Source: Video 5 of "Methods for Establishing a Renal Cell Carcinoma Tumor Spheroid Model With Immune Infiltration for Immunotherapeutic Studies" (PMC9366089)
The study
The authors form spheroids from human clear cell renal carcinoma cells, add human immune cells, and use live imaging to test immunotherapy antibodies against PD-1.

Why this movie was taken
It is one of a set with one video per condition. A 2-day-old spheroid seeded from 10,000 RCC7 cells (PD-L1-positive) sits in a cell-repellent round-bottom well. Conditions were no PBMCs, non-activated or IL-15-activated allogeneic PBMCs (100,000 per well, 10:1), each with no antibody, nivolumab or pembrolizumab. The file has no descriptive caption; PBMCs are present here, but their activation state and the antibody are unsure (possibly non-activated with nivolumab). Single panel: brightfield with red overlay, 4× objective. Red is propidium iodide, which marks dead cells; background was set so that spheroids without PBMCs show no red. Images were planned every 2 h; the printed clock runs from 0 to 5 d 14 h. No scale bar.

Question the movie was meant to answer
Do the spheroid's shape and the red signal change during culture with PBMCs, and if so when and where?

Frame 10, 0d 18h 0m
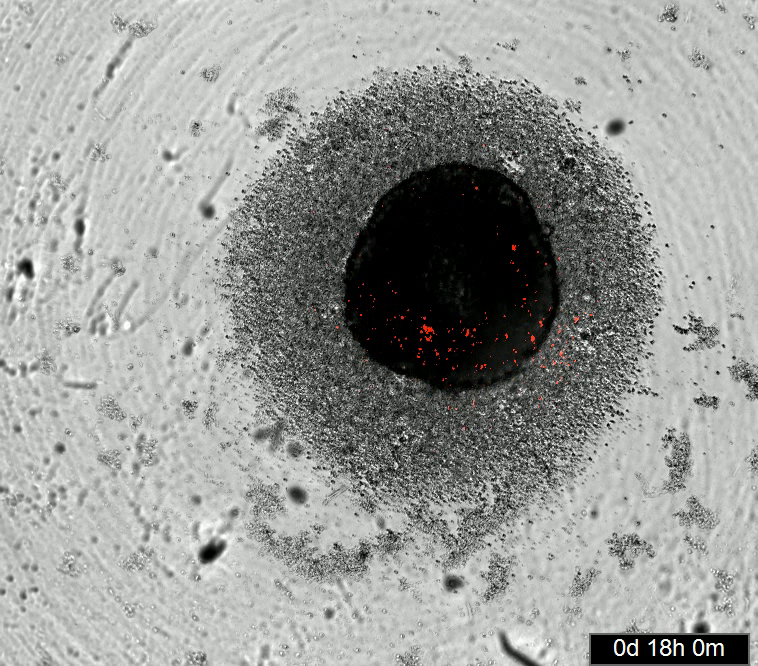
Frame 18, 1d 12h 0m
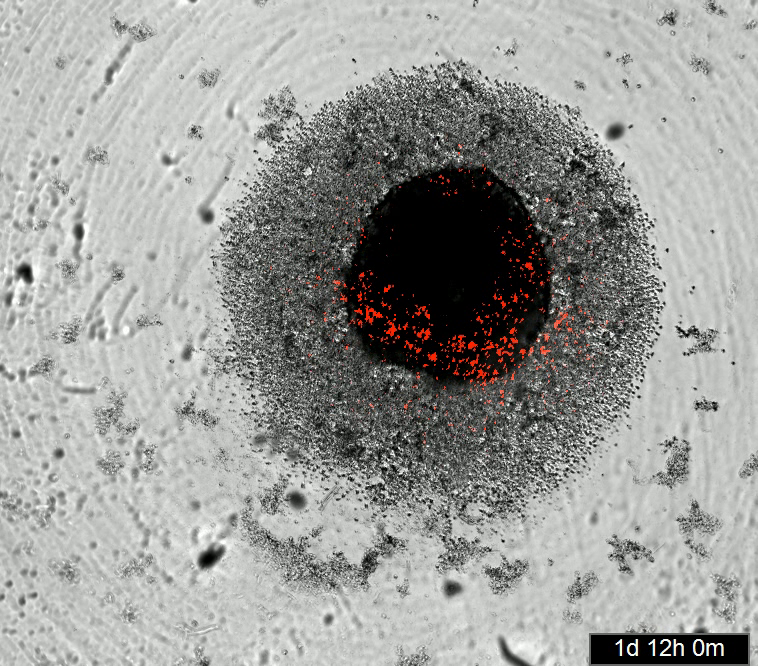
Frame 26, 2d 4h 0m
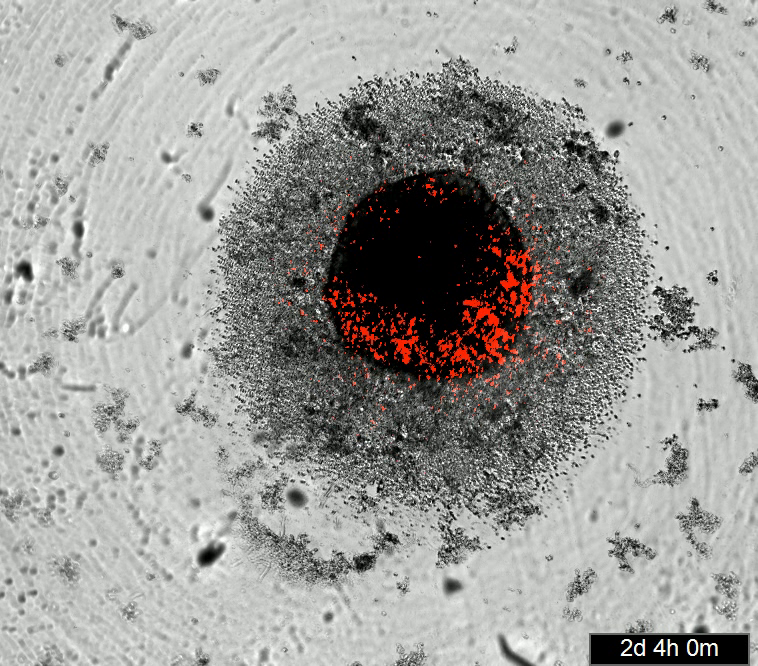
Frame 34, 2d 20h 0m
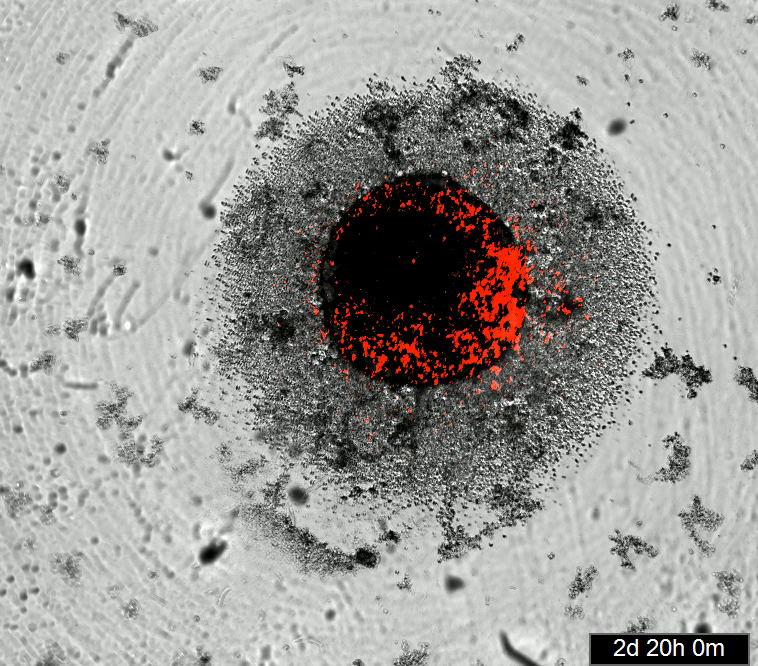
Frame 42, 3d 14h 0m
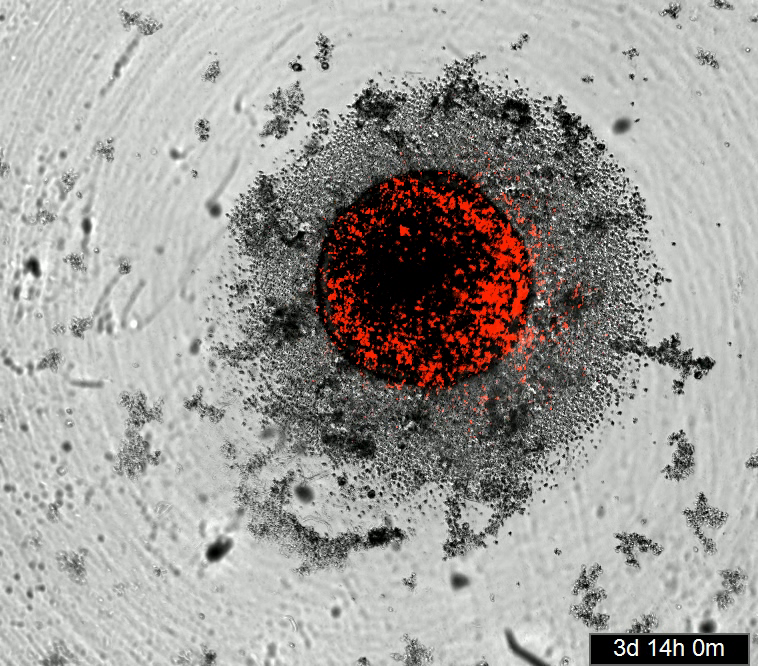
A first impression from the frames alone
The focus of death moves round the margin in one direction over five days. Seen: the heaviest propidium iodide label lies along one side at about 1d, on the adjoining flank by 2d 4h to 2d 20h, and over the next shoulder by 5d 14h. It always advances in the same sense. The first-affected side becomes patchier by 2d 20h while the new flank becomes solid. The notes explain parts of this by a turn of about 15 degrees, a roll and new death, but treat each as a separate event. Inference: either the spheroid turns slowly in one sense, carrying a dead cap, or killing travels round the margin as a front, with recruited effectors leaving exhausted territory for fresh targets. Slow one-way rotation driven by asymmetric immune traction would itself be unusual. A travelling killing front would mean that death is spatially self-propagating.

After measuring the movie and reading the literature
Spheroid turn plus spreading death shifts red patch
In this one well the brightest patch of dead cells seems to creep round the tumour ball, but on days 2-3 the ball itself turned by about 14-21 degrees and label filled in beside the arc where it began, rather than a front of death circling the ball.

What cannot be tested comes first: tumour cells and effectors are unlabelled and only the underside is seen, so neither the cause of turning nor the cause of spread is known.

The first reader saw the densest propidium iodide label move steadily round the spheroid for five days. In this one well the movement is clear only between frames 20 and 36, when mean direction goes from -79 to -20 degrees. Early sparse label goes the other way, the direction falls back 22 degrees between frames 37 and 48, and the last swing is weakly defined and straddles a field jump.

Was dead tissue carried, or did death travel? Fine speckles, with their coarse distribution removed, turn 14-21 degrees counter-clockwise from about frame 22 to 35 in six of six estimates. Imposed turns were recovered within 0.5 degrees in 16 of 16 tests, and most real matches exceed a mirrored null. The brightfield outline was too inconsistent to confirm this. The outer immune collar turned 0-3.5 degrees.

In the spheroid's own coordinates the densest sector is at -45 or -15 degrees in 15 of 16 readings. Label fills outward over the right shoulder, and the far side fills last, its final gap narrowing from both sides in all eight settings. So the drift is partly a turn, about a quarter to a third, and otherwise mostly uneven filling. A circulating front is not supported. Two measurements go against my reading: the sparse left flank loses 35-39% of its label even after derotation, perhaps by tilt, and collar label drifts farther than the collar turns.

Other wells give no rule. None of three other PBMC movies repeats a steady one-way drift: Video 8 starts in separate patches and its mean direction goes the opposite way, Video 2 begins on the left, Video 6 fills within about 14 h. Video 8 nevertheless turns in the same sense at nearly the same time (r = 0.47, shift p = 0.05), which hints at a plate-level cause. Outlines in both controls without PBMCs also change orientation, so immune traction is not required. Three of four PBMC wells are heavier on the right, so optics or tilt may contribute.

The paper gives whole-spheroid intensity only; Figure 6A shows another one-sided start. Local recruitment by arriving T cells is known elsewhere, but was not measured here. The lesson is modest: correct for turning before reading spatial death patterns in round-bottom wells.

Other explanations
1. Travelling killing front leaving exhausted territory: about 0.07. For: collar label moves steadily the same way; left flank loses about a third of its sparse label. Against: dense sector fixed in spheroid coordinates (15 of 16), last gap closed from both sides, direction reverses; Video 8 mean direction runs the other way, +27 at f16 to -42 at f40. PI label persists, so absence of loss alone would not exclude a front.
2. Sustained rotation by asymmetric immune traction: about 0.05. Against: one bout of about 24 h with partial reversal; 2 of 2 controls without PBMCs also change orientation. Traction itself was not measured.
3. Rolling as the main cause: about 0.1. Speckles moved about 27 px with the 31 px leftward slide at f17-37, which is against it; out-of-plane tilt cannot be excluded, particularly at f54-55, and could explain left-flank loss.
4. Lighting, tilt or spectral correction favouring the right, contributory: about 0.3. For: 3 of 4 PBMC wells are heavier on the right or lower right for long periods; control interior is lighter there. Against: Video 2 is heavier on the left.
5. Pixel noise: rejected for f20-36, likely before f8.
(3 and 4 can act together with the leading explanation.)

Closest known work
Nearest opened: PMC9166723 (passages). First T cells on a spheroid speed further recruitment and killing is cooperative. Same: local self-reinforcement could give contiguous spread. Differs: antigen-specific mouse CTLs in droplets; no angular position of death or rotation in the passages read. 
PMC7669268 (opened, passages): CTLs swarm on tumouroids through CCL3/CCL4; collagen-embedded, no travelling death focus in passages read.
PMC9366089 (source, opened): same wells, total red only.
PMC12520373 (opened; no match for rotation, asymmetry or drift): similar assay.
PMC12859480 (abstract opening only): displacement and well rotation confound time-course imaging of 3D culture.
PMC9943890 (abstract opening only): epithelial colony rotation.
What is left as new: only the measured split, in one well, of an apparent drift into a turn and local filling.

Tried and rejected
Stage drift: removed by using the spheroid centroid; background shifts measured. Rolling with a stationary underside: speckles travelled with the outline. Red registration driven by the spreading focus: repeated with coarse distribution removed, imposed turns and mirrored null. Outline as independent check in Video 5: inconsistent between lags, so not used. The f52-56 step at lag 4 (+25 deg, correlation 0.16) is at null level, so rotation after f52 is not claimed. Video 2 rotation rejected because its mask takes in PBMC clumps. My first draft said no sector lost label; the relative measure in a check contradicts that for the left flank and it is corrected. Frame 66 repeats 65.

